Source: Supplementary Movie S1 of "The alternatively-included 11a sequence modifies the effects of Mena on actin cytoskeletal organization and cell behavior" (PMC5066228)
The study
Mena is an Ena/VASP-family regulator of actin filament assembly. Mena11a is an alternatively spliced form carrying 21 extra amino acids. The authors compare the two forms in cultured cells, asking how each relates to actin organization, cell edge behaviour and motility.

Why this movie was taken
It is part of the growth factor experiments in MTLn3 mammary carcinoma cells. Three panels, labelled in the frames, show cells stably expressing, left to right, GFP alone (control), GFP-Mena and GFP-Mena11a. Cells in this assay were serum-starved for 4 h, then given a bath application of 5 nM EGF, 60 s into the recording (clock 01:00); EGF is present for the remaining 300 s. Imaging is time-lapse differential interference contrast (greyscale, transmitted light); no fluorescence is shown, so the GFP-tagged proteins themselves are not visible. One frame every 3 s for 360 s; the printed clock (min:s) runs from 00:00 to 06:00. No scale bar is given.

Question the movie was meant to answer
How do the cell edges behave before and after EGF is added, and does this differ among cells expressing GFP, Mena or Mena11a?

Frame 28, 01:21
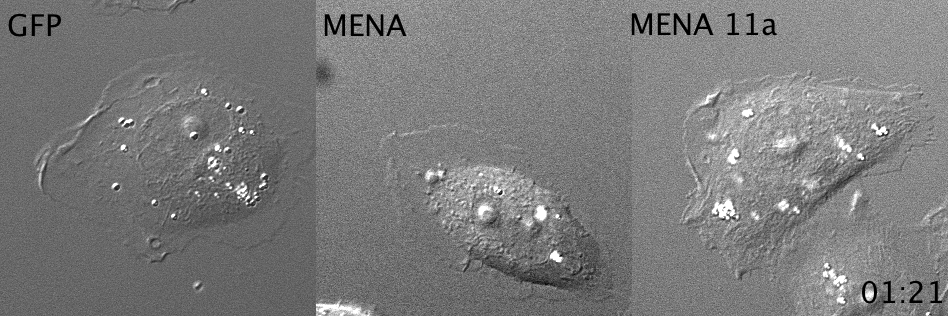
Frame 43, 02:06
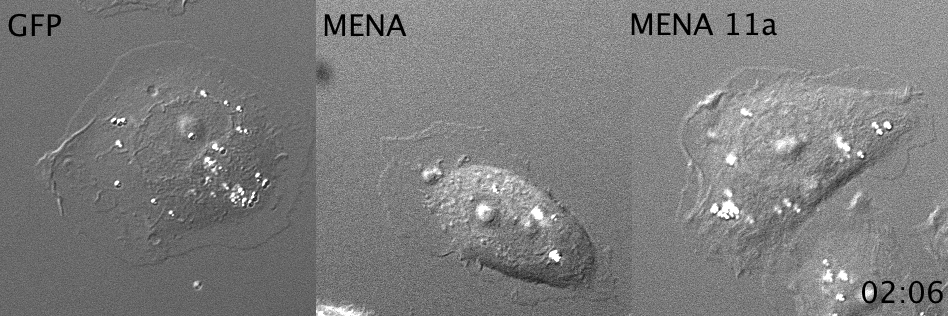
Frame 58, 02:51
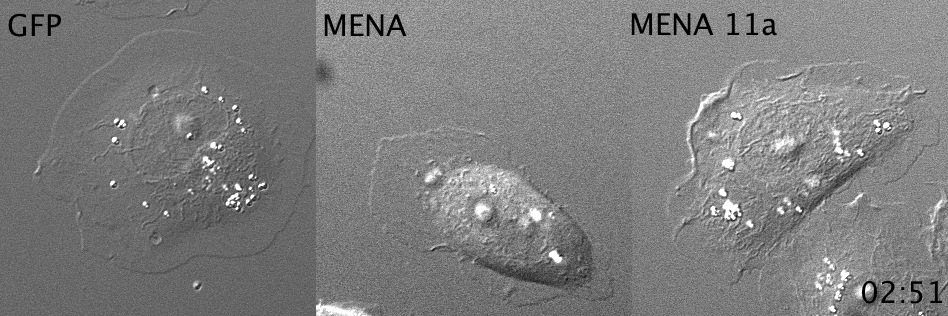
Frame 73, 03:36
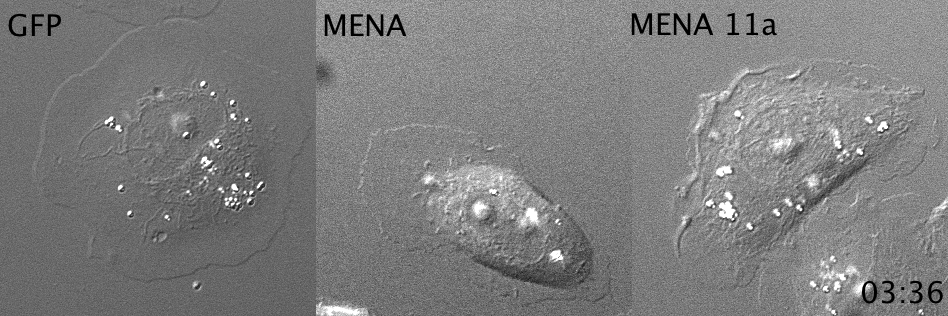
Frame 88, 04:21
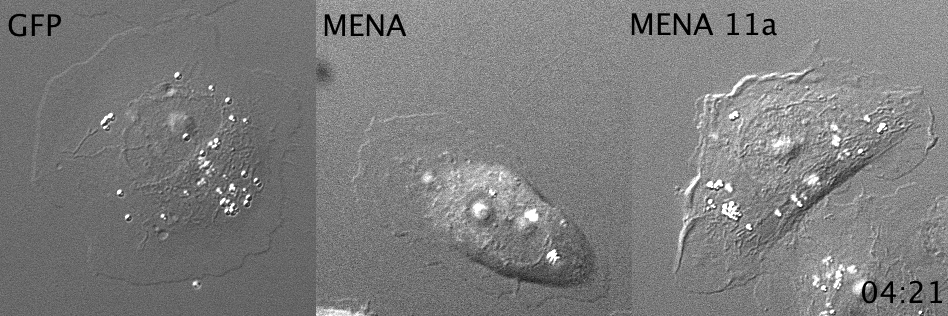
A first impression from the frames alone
The Mena11a cell starts protruding on time but does not keep its edges flat. Seen: thin sheets leave the upper edge as early as in the other cells (from about 01:27). The side margin then thickens into a ridge from about 02:21 and the upper margin folds from about 02:51, and these ridges shift inward, so the side edge ends near its starting place. Right-flank folds follow later. Inferred: in this cell EGF sensing and the first protrusion look intact while maintenance fails, which suggests a defect in adhesion, filament persistence or flow coupling after initiation, not in barbed-end generation. Caveat: one main cell with folds before EGF.

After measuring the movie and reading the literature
Mena11a cell edges protrude, then fold back
After a growth factor is added, a cancer cell carrying the Mena11a protein pushes out thin sheets in places, but most of the edge that could be followed then thickens, folds and stalls or slides back; the source paper already reports this as shorter-lived, 'failed' protrusions.

What speaks against the finding comes first. Each movie has one main cell per condition, so no claim about isoforms can rest on them. Folding also occurs in the Mena cell (about 7 of 18 scorable directions, mostly brief) and on part of the S>A cell. The side margin of the Mena11a cell hardly protrudes at all and ends about 20 px inside its starting line, not near it.

What remains is real. In the Mena11a cell the upper edge moves out at 0.19-0.36 px/s, inside the GFP scatter of 0.13-0.51. At one position it peaks near 171 s, thickens into a ridge (contrast 16 to over 80) and slides back past its start. Scored by eye around the perimeter, 11 of 16 directions fold after EGF, against about 2 of 24 in GFP. The GFP cell is a useful control: it starts with an equally strong fold (71-79) and replaces it with a flat edge (15) by 120 s. Drift runs the wrong way to explain the retreat. The second movie's Mena11a cell also advances, folds and returns, making 2 of 2 Mena11a cells.

I tested whether old folds decide where failure happens. Several Mena11a directions folded without an evident earlier ridge, while about nine GFP directions that began folded ended flat. That idea is mostly rejected.

The paper already holds the main result. Many-event kymographs give shorter protrusion time and persistence for Mena11a with unchanged velocity, and the text calls these 'failed protrusions'. EGFR phosphorylation is unchanged. Intact sensing and speed with failed maintenance is therefore the authors' own finding.

Two parts of the first interpretation fail. Barbed-end generation is not spared: its signal is about half of control at 60 and 180 s of 5 nM EGF. And 'on time' is not the population picture: after 60 s of EGF, median area is about 1.00 for Mena11a against 1.03 for GFP and 1.065 for Mena, although that does not separate late onset from early collapse.

A sparse, weak network that lifts off would fit normal speed with few barbed ends, but cause is untested here; I found no adhesion or flow measurement. Ena/VASP loss in melanoma cells gives the opposite split, slower protrusion with little change in persistence. Nothing new is established: the regional mix of stable and folding edges is seen in two cells, and its mechanism is unknown.

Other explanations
1. Adhesion or flow-coupling defect with normal barbed ends. For: folds lift and move inward after advance of ordinary speed. Against: barbed ends are reduced; no adhesion or flow data in what I read. Sole cause about 10%; contributor about 40%.
2. Cell-to-cell variation. For: one cell per condition per movie; the Mena cell folds in about 7 of 18 directions and S>A in some. Against: the paper's many-cell data. About 10% as the whole explanation; the movies alone could not exclude it.
3. Folding inherited from folds present before EGF. For: the side ridge is continuous with an old corner fold. Against: directions 75-120, 165, 225 and 255 had no evident pre-EGF ridge yet folded, while about 9 GFP directions that began folded ended flat. About 5%.
4. Reduced EGF sensing. Against: unchanged pY1068 and pY1173. Under 5%.
5. Focus or drift artefact. Against: checks. Under 2%.

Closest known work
PMC5066228 (source; opened): same cells, same phenotype, quantified; leaves only onset timing and the perimeter pattern unscored, and gives reduced actin assembly as the cause.
PMC7239657 (opened at passages): Ena/VASP loss in B16-F1 lowers protrusion rate by 35% with persistence not significantly changed, the opposite split; it summarises Bear 2002 (not opened), where excess Ena/VASP gives longer filaments prone to lifting rearwards in ruffles.
PMC3850953 (opened at passages): MTLn3 kymographs; cofilin knockdown lengthens persistence; same cells and method, other protein, opposite direction.
PMC10047565 (abstract only): Ena/VASP-deficient cells ruffle when capping protein is removed.
Left as new: nothing established.

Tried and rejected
Drift or focus as the source: rejected. Pre-EGF folds as the determinant: tested with radial kymographs and mostly rejected. Folding as a Mena11a-only feature: rejected. Template tracking of a fibre tip failed (correlation below 0.3). The Mena dark-spot template was noise-limited (about 0.6) and not used. S2 Mena11a noise estimate (37.7) discarded as unreliable, probably label in the box. Whole-cell area segmentation not attempted. Searches found no earlier Mena11a edge study.

